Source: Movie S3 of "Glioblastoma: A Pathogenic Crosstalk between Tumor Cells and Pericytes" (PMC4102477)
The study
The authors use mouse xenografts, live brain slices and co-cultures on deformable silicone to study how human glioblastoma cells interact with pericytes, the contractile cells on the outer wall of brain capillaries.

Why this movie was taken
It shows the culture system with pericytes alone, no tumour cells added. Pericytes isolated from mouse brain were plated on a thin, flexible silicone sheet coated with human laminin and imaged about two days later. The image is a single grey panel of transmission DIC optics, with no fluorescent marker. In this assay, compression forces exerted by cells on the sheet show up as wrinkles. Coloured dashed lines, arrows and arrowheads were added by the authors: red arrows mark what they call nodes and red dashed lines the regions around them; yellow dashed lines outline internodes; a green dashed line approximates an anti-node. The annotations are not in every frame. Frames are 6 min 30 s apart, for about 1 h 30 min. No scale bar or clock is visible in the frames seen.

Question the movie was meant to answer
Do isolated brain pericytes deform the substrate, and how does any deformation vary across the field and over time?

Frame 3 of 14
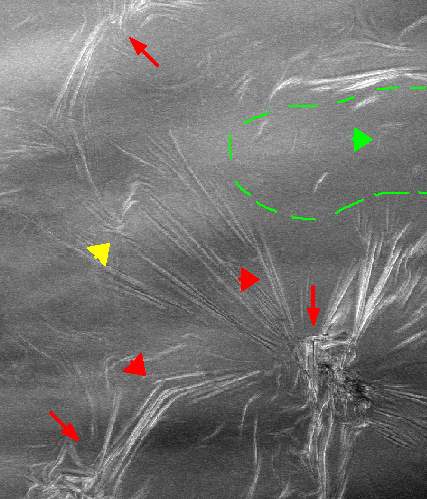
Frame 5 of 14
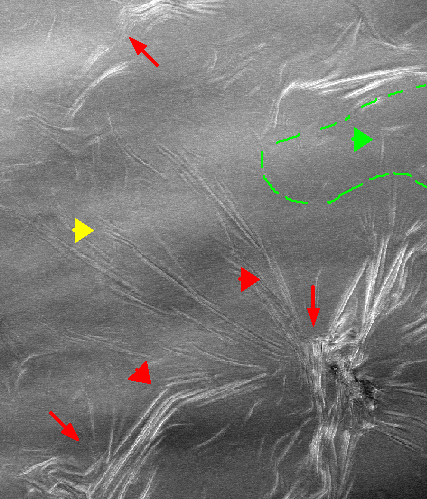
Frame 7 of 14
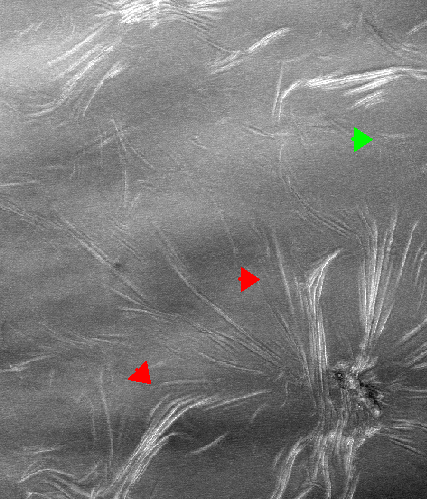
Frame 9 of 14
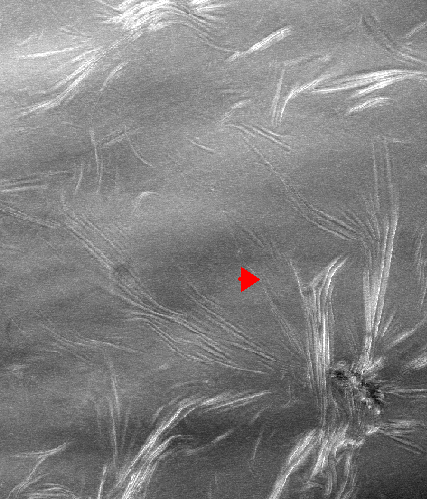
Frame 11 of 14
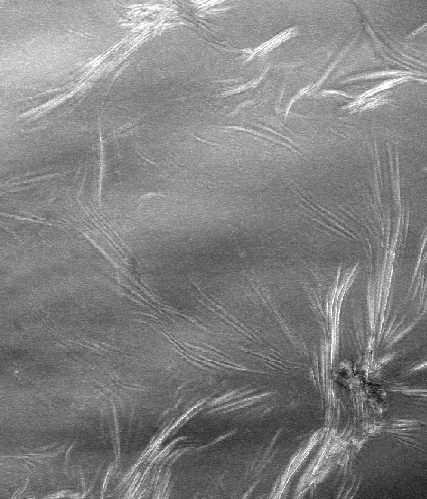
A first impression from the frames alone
The strong node seems to contain a second, unmarked force centre below its core. Seen: in frame 1 a continuous tangle runs down from the core. From about frames 4-5 it has a waist: fine, nearly parallel folds span from the core side to a transverse crumpled edge, below which thick folds begin abruptly, and a separate small fan leaves that edge sideways. The arrangement lasts to frame 14. Established: stretching a thin sheet between two grips can produce folds along the line joining them. Inference: the node is probably at least two anchors pulling on the silicone between them, such as the two ends of one elongated pericyte or two neighbouring cells, rather than one point contraction. This would explain why its lines reorganise without its core moving.

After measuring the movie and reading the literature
A pericyte node stops acting like one point
In one pulling site of one pericyte culture, a group of wrinkles that first pointed at the site's dark centre later pointed to an edge roughly 60 micrometres below it, which fits a broad patch of pulling cells as well as it fits two separate pullers, and the movie cannot tell these apart.

Brain pericytes on a thin silicone sheet pull hard enough to wrinkle it, and the wrinkles gather at nodes. The first reader proposed that the strongest node hides a second pulling centre below its dark core, with the sheet stretched between them. The tests that would decide this, staining this node's nuclei and adhesions or cutting the sheet, cannot be done on a movie. What follows concerns one node.

Seen: from frame 5 the tangle below the core thins to fine upright folds that meet a crosswise edge with thicker folds beneath. Fold contrast there drops from 17-19 to 9-15, but it stands out from random windows in only 3 of 14 frames. The edge is not new, being 43 px from the core in frame 1 and 41 px in frame 14, and the core drifts 23 px with the field.

The clearest change is in the side fan. In frames 1 and 2 its folds point within 7-13 degrees of the core. In frames 7-14, 8 of 8, they miss the core by 41-50 degrees, where chance is 45, and point within 9-12 degrees of the edge vertex. The fan just above points at the core in 14 of 14 frames. So from frame 7 this node is not a single point at its core. One point left of the core would still fit both fans, though less well.

The proposed mechanism is not shown. In simple elastic models two pulling centres miss the waist folds by 43-55 degrees, and two ends of one cell by 69, since ends pulling together fold the sheet across their line, consistent with wrinkles measured mostly perpendicular to traction in PMC9010416. Only sideways contraction fits the waist (21 degrees), and it fits nothing else. One broad patch has the lowest whole-node error (21 degrees) but misses the waist (55). No model fits all parts, and all were placed by hand.

The source paper suggests an ordinary reading. It links nodes to alpha smooth muscle actin, and a stained example in another field is a patch with several nuclei, of a size similar to the core-edge distance, roughly 60 micrometres by eye. Another of its pericyte-only nodes is elongated. A similar crosswise edge is seen by eye at one node in Movie S4, 1 of 2 movies opened.

Inference: a broad contractile patch whose lower margin is the edge, about 45%; two separate cells, about 20%. What is left as new is only the fan's change of origin, in one node. It is a small refinement of a published picture.

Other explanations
1. Two separate contractile cells with sheet stretched between them: about 20%. For: separate origins for the fans; lower-fan error 17-18 deg. Against: waist folds missed (43-55 deg, chance 45), whole node no better than the core disc (25-28 v 26). A freer second equal-strength centre gained 0.9-3.6 deg on held-out tiles in 7 of 8 frames and lost 0.8 in one.

2. Two ends of one pericyte along the core-edge line: about 5%. Ends pulling inwards compress the sheet between and fold it ACROSS that line; 69 deg waist error. PMC9010416 measured wrinkles predominantly perpendicular to principal traction.

3. A single centre displaced to the left of and below the core, for example because the dark core is debris or a raised cell and not the puller: about 10%. For: fits both later fans to 10-17 and 4-10 deg. Against: that is up to 2-3 times the error of separate origins, mainly in the upper fan.

4. Sideways contraction across the waist: about 10%. The only tested model to fit the waist (21 deg), but fails the lower fan, upper fan and folds below (43-48 deg). It may be one component.

5. Passive fold mechanics after the upper tangle relaxed between frames 6 and 7: about 10%. For: contrast steps are common, folds bend through the edge. Against: the fan leaves from the vertex; the fan had already begun to turn by frames 3-6, before the tangle relaxed.

Imaging artefact: unlikely. Shared drift 0-3 px per frame, no repeated frames, saturation below 0.4%.

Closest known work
PMC4102477 (opened, source) is nearest: pericyte wrinkles gather at alphaSMA-linked nodes, and its figures already show a multinucleate alphaSMA patch (S2I-K') and an elongated node (S9K). Left as new: only that in one node the lower fan changes its origin from near the core to a lower edge during the movie.
PMC9010416 (opened in passages; wrinkle force microscopy): single cells, wrinkles mostly perpendicular to principal traction, dispersed wrinkle groups in elongated cells. Same reading of force from wrinkles; no nodes, no pericytes.
PMC9915997 (opened in passages): fibroblasts wrinkle a membrane into networks around a condensed stromal core; different material.
PMC10693527 (listing only, not opened): heterogeneity of cultured brain pericytes.
Harris 1980 and 1981: seen only as citations in PMC9010416.

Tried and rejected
- My own earlier wording that the node 'is not one point' was too wide: one off-core point fits both fans moderately. Narrowed to 'not a single point at the core, frames 7-14'.
- Free convergence points for six sectors: noisy. The bootstrap in a check often ran to the grid border in x; replaced by the angle test in a check.
- Fold counts: no difference between zones. Dark-pixel centroid of the core: unstable, replaced by tracking.
- Fitted one- and two-centre models: strengths stayed equal, local minima likely. Core plus vertex as fixed centres was no better than core alone (27-35 v 26-32 deg); free single centres moved to the lower left in frames 7-14.
- Hand-placed models: no tested model fits every sector.
- Core standing still, and the edge first appearing at frames 4-5: not upheld.
- Eight literature searches found nothing closer.

